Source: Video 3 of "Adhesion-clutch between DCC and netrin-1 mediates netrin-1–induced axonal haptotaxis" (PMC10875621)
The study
The authors culture hippocampal neurons from embryonic day 16.5 mice on surfaces coated with the guidance protein netrin-1 or with a control coating, and study how the axonal growth cone (the motile tip of a growing axon) interacts with the surface. One protein of interest is shootin1a, reported earlier to link actin filaments to cell adhesion molecules.

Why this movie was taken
It compares actin in growth cones with and without shootin1, both on glass-bottom dishes coated with polylysine and then netrin-1. Two panels, labelled in the frames: left, a wild-type (WT) neuron; right, a shootin1 knockout (KO) neuron. The greyscale signal is HaloTag-actin, which reports actin; individual fluorescent speckles can be followed to track actin filament movement. Live fluorescence microscopy, one frame every 5 s for 295 s (60 frames). No clock or scale bar is visible in the two frames checked.

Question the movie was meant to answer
How do the actin speckles move in the growth cone over time, and does this differ between the wild-type and the knockout neuron?

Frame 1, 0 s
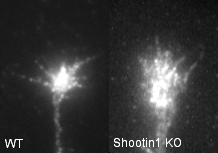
Each growth cone is an actin motor at the tip of an axon. Known from other work, actin filaments polymerise at the leading edge, and this assembly, with myosin II pulling, drives the network rearward as retrograde flow. Shootin1a acts as a clutch: it couples the moving filaments, through cortactin, to the adhesion molecule L1, so part of the flow's force becomes traction on the substrate. Netrin-1, signalling through its receptor DCC and Pak1, promotes shootin1a phosphorylation and tightens this coupling. An engaged clutch should slow the flow, so on netrin-1 the knockout's speckles would be expected to slip rearward faster.

At the start, both growth cones are spread and rich in actin. The wild-type cone has a compact, actin-dense body on a thin axon and extends several long filopodia, where HaloTag-actin appears as separate speckles that can serve as flow markers. The knockout cone still builds filopodia and forms a broader fan of radial, rib-like bundles converging on dense actin near the axon neck, so shootin1 is not essential for assembling these structures. With one cell per genotype, the shape difference may be ordinary variation, and intensity may reflect labelling or display scaling. A single frame cannot reveal flow speed.

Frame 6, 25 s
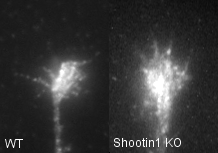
Both growth cones are carrying actin inward along their side filopodia while remodelling the body within seconds. In the wild-type cone, separate speckles on one long filopodium creep steadily toward the body. In the knockout, a bright cluster on the opposing lateral filopodium moves inward two to three times as far in the same 25 s. This is the direction retrograde flow predicts, and the difference is what weaker clutch coupling would give, although it is only one filopodium per cell.

The wild-type compact core opens into a broader, ribbed sheet, and actin fills the gap between the central bundle and the forward filopodium on one side, probably as an Arp2/3-driven veil advancing between bundles. The knockout cone first gathers actin into a central rib. Its densest actin then shifts from the neck to mid-cone, a change of distribution that need not mean filaments moved forward. A new filopodium emerges at the front as the long lateral one shortens, and a rear side protrusion appears and then fades. Protrusion therefore continues without shootin1.

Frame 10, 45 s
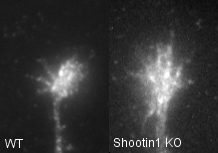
Both growth cones carry actin filaments rearward from the periphery, and individual clusters can be followed. In the knockout, a bright actin cluster near the base of a front filopodium moves toward the neck at a steady rate, while that filopodium still extends ahead of it, so this is retrograde flow rather than edge withdrawal. In the wild-type cone, speckles on the long side filopodium also creep inward without pausing, but cover only about a third of that distance. The knockout's filopodia are no wider than the wild type's, so greater magnification of its panel is unlikely to explain this. It fits weaker clutch coupling without shootin1, but it rests on a few speckles in two cells.

Assembly continues meanwhile. The knockout fills the gap between its two front filopodia with an actin web, probably an advancing veil, while its dense central actin thins and a rear side branch appears. The wild-type cone loses its straight front edge and rounds up, yet a second side filopodium lengthens, so protrusion is local rather than cone-wide.

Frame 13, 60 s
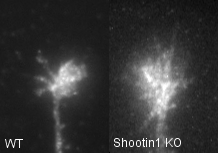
The knockout cone keeps carrying actin rearward, and the transport slows where the filaments pile up near the neck. The dense mid-cone cluster slides back at a fairly even pace and stretches along the axon axis, while the cluster at the neck hardly moves. The gap between them closes, as expected if peripheral filaments flow into a central zone where they are compacted and taken apart, though severing is not visible here. Behind the flow, the front web and filopodia dim, so local assembly probably falls short of removal. Actin meanwhile gathers into a bundle on one flank.

In the wild-type cone, the main speckle on the middle side filopodium keeps its slow inward pace until about 55 s and then stalls near the filopodium's base, so wild-type flow also slows as it reaches the body. The outer shaft fades. The neighbouring filopodium extends forward and its tip stays speckled. The knockout's front cluster moves more than twice as fast over the same seconds, as weaker clutch coupling would allow.

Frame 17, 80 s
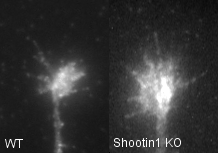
The knockout cone gathers its actin into a dense core while rebuilding its edge. The flank bundle shifts inward over the first 10 s, then breaks into fainter clusters and disappears as a distinct structure, as central actin between mid-cone and neck condenses and brightens. This fits inward flow feeding a compaction zone, probably helped by myosin II, but local assembly or disassembly could also redistribute the signal, and the clusters cannot be traced all the way into the core. The cone meanwhile grows thin filopodia at the front and along both sides, so it did not stay short of edge assembly as the dimming at 60 s suggested.

In the wild-type cone, the forward filopodium's tip advances well past its speckled clusters, which move inward only slightly. Tip assembly is therefore outpacing rearward transport, as an engaged clutch would favour, though faster polymerisation alone could lengthen it. The opposite side also sends out a filopodium. A cluster on one of the knockout's rear side filopodia moves inward more than twice as far as wild-type filopodial speckles over 65-80 s, extending the earlier difference to another pair of filopodia.

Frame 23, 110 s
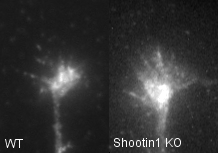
The knockout cone compacts its central actin toward the axon neck, then spreads a new protrusion to one side. From 80 to about 90 s the front of the dense column moves back while its rear edge stays almost fixed, turning the column into a wedge. It then stalls, as expected where inflow meets a compaction zone. The front filopodium withdraws its tip until about 100 s, so assembly there no longer offsets retrograde flow and disassembly. Around 100 s a faint actin veil appears beside the shortened side filopodium, and a filopodium soon extends beyond it, probably after local Arp2/3 and formin activation. Shootin1 is therefore not required for rapid protrusion. On the opposite rear side, a bright filopodial segment slides inward from 100 s.

The wild-type cone shrinks its body into brighter ribs. Its forward filopodium fades to separated speckles, so the advance seen at 80 s was transient. The middle side filopodium persists, and its speckle creeps inward several times more slowly than the knockout's segment, as stronger coupling would predict. A small actin-rich side protrusion on the axon shaft, already present in the first minute, also persists.

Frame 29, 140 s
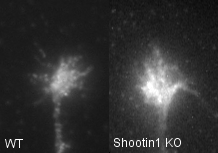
The knockout cone breaks up its compact core and redistributes actin to its flanks. The core stays dense beside the neck until about 120 s, then divides and dims, and by 140 s the densest actin lies on one flank. Local disassembly with new assembly probably explains this better than bulk transport. On the other flank, the faint veil condenses into a thick bundle at the base of the filopodium, perhaps through myosin II or crosslinking. A front-side filopodium appears, peaks near 130 s and fades.

Flow can be compared on like structures here. From 110 to 125 s, a bright segment on the knockout's rear side filopodium moves inward, while the wild-type middle side filopodium's speckle creeps in at only about a fifth of that rate. The knockout's rear filopodium also pivots, but a bright segment on its lateral filopodium, which pivots little, travels inward at a similar speed. This supports weaker clutch coupling without shootin1.

The wild-type core loosens into separate speckles and a new filopodium extends from the far side, so its protrusion continues despite slow filopodial flow.

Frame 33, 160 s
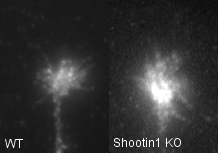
The knockout cone reverses its 140 s dispersal and packs its actin back into a dense core. Actin on both flanks converges inward: the side filopodium fades by 150 s, its basal bundle weakens as it is lost into the core, and the opposite mass shifts toward the axon axis, fastest until about 155 s. The core's rear edge barely moves, again fitting inward flow that stalls in a central compaction zone, probably with myosin II contraction. Saturation hides the speckles there, so local assembly could also contribute. Ahead of the core, a faint cluster on the front filopodium moves steadily toward the neck from 145 s. By 160 s, a speckled protrusion at the front and thin processes at the rear show that edge assembly continues without shootin1.

The wild-type cone spreads its actin into a more open, radial array. Its rear side filopodium lengthens until 150 s and then fades, while the opposite flank's bundle gives way to several finer filopodia. Speckles on its middle side filopodium and at its front creep inward at roughly a third of the knockout cluster's pace or less, so the difference in flow persists.

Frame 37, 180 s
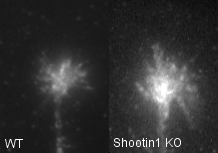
The knockout cone reopens its compact core and rebuilds its edge, so the packing at 160 s was another transient phase. Its dense actin stays broad until 165 s, then thins and narrows toward the axon axis, probably because disassembly outpaces inward supply. Meanwhile a front protrusion advances in steps, one flank spreads into a faint web and a process forms on the other. The short rear process folds into the axon neck by 175 s, perhaps drawn in by contraction, while the longer rear filopodium swings and extends. Strong protrusion without shootin1 again argues that the clutch is not needed for assembly itself. One bright dot over the knockout core never moves and is probably a camera defect, not anchored actin.

The wild-type cone holds the tip of its middle side filopodium nearly still, suggesting tip assembly balances rearward flow. Its far front filopodium peaks at 165 s, then retracts as its speckles move inward. Clusters at the knockout front move inward at about twice the pace of wild-type front speckles, so vigorous protrusion and faster rearward flow occur together in the knockout.

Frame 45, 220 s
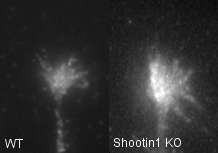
The knockout cone shifts its actin asymmetrically, building a veil on one flank while its dense actin elongates along the other. By 195 s a thick lateral filopodium has grown out beside a thinner front-side one, and by 200-205 s a ribbed web fills the gap between them, as expected of Arp2/3-driven branching. The lateral filopodium then swings rearward, dims and withdraws. On the opposite flank, a long filopodium peaks near 200 s, folds toward the axon axis and shortens. A bright band appears at its base by 215 s, probably from bundle convergence plus local assembly, while the rear core loosens by 220 s.

The wild-type cone loses its fine rear-side filopodia and narrows into a forward-facing fan. Its middle side filopodium now withdraws slightly, so the balance at its tip at 180 s was temporary.

The knockout moves clusters inward on its rear filopodium and in the new web at about twice the pace of speckles on the wild-type front. The pivoting lateral filopodium is a poorer flow marker, but these other tracks again fit weaker coupling.

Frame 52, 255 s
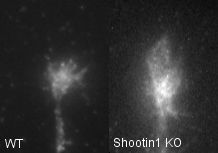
The knockout cone pushes its leading edge forward while its dense actin moves the opposite way, which separates edge assembly from central transport. Until 230 s the flank band narrows but holds its place as the web beside it joins a rounded front. By 240 s the band has broken up and its dense front has dropped toward the neck. The core then compacts more slowly over a nearly fixed rear edge, again as if inflow meets a compaction zone. Ahead of it a faint veil advances, fastest at about 225-235 s, and tapers to a point by 255 s, probably through Arp2/3-driven assembly outrunning retrograde flow. The lateral filopodia fade into the body, and the rear one swings outward and shortens. Disassembly may explain much of the core's retreat, but a cluster on the flank does move toward the neck from 245 s.

The wild-type cone shortens its far front filopodium and briefly grows a thin rear-side one. Its main side filopodium keeps its tip nearly still from 240 s, suggesting balanced assembly and withdrawal. Its front speckles still creep inward until about 240 s, at roughly half the knockout cluster's pace. The small side protrusion on the axon shaft stays at its earlier site.

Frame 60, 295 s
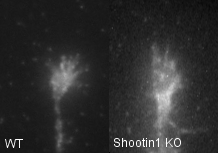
The knockout cone carries flank actin rearward while its front loses the balance between assembly and removal. The tapered front extends into a thin filopodium by about 270 s, then withdraws and gives way to two short filopodia. A flank cluster moves toward the neck from about 265 to 280 s, then slows as it merges with the dense actin. This fits retrograde flow stalling in a compaction zone, but the cluster moves about twice as fast as most others in this cell and lies at a withdrawing edge, so retraction or contraction may add to flow. By 295 s, the core has spread into the neck and an oblique bundle on the opposite flank. The rear filopodium fades, returns and lengthens sideways, so protrusion remains vigorous without shootin1.

The wild-type main side filopodium briefly extends, then shortens by 270 s, ending its earlier balance. Short, speckled forward filopodia lengthen as the body narrows, while their speckles still move inward slowly.

Across the movie, speckles that can be followed for 20 s or longer move inward in both cones, about twice as fast in the knockout, with no slowing or speeding of either cone over time. An engaged shootin1a clutch would predict this, but one cell per genotype cannot establish it.

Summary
Growth cones assemble actin at their edge and carry it rearward, and shootin1a is known to couple that flow to adhesion molecules, turning it into traction (PMC6080949). Both cones turned over actin continuously without clear net advance in 295 s. The wild-type cone opened its compact core into a ribbed body by 25-60 s, shrank around 110-125 s, became a radial array around 160-190 s and narrowed to a forward-facing fan by 295 s. Its side filopodia extended, stalled and withdrew, while their speckles crept inward slowly and steadily, slowing near the filopodium base. The knockout cone carried clusters rearward about twice as fast throughout, and they slowed as they met dense actin. Its core repeatedly broadened (about 140-150 and 210-245 s) and narrowed again (by 130, 195, 255 and 280 s), probably through inflow, myosin II contraction and disassembly, and ended nearer the axon. Meanwhile it kept building filopodia and veils, with a lateral web at 200-205 s and an advancing front until about 270 s. Shootin1 is therefore not essential for protrusion. Both signals dim over the movie, to a little over half in the wild type and about 70% in the knockout, which probably reflects bleaching in both; saturation hides some of the knockout's early loss.

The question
Yes, for these two cells. Actin speckles and clusters move inward from the edge toward the neck in both cones, and they move about 2.3 times faster in the knockout: in about 20-25 tracks per cone followed for at least 20 s, the middle halves of the two speed ranges do not overlap. The difference holds in the first 100 s, where both cones have many tracks, and later as well, though few wild-type tracks remain then. Single pairs agree: at 25-45 s the wild-type filopodial speckle covers about a third of the knockout cluster's distance, and at 110-125 s about a fifth, with the caution that the knockout filopodium pivots. The fast cluster at 265-280 s may include edge withdrawal. In the study's companion movie of the two coatings, followed in the same way, flow is about half as fast on netrin-1 as on polylysine, so the knockout on netrin-1 resembles a cone whose clutch is weakly engaged. This fits published work in which netrin-1 slows actin flow and a shootin1a fragment that blocks coupling speeds it (PMC6080949). It does not establish a genotype difference: there is one cell each, tracks within a cell are not independent, and dense actin hides most speckles. There is no scale bar, so absolute speed is unknown, but the knockout's filopodia are no wider than the wild type's, which makes greater magnification of its panel an unlikely explanation.

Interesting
1. Both cones alternate between compact and spread states over tens of seconds, and the knockout's core gathers closest to the neck. This could reflect uneven inflow or pulsed myosin II contraction. I am fairly sure of the alternation in both, so it is not a knockout trait, but not of its regularity or cause. Imaging actin with myosin II in many cells of both genotypes, with and without blebbistatin, would test it.

2. The knockout front advanced while dense actin retreated (225-255 s), so edge assembly and central transport can diverge, and faster flow did not prevent protrusion. I am moderately sure, because disassembly may mimic part of the retreat. Sparse single-molecule actin tracking plus a membrane marker, with Arp2/3 inhibition, could separate assembly, flow and loss.

3. The wild-type axon shaft keeps an actin-rich side protrusion at one site from the first minute to the end, waxing and waning. It might mark a persistent actin patch or an early branch site. I am confident that the site persists, but unsure of its fate. Longer imaging with a microtubule marker, on netrin-1 and control coatings, would show whether microtubules enter and a branch matures.

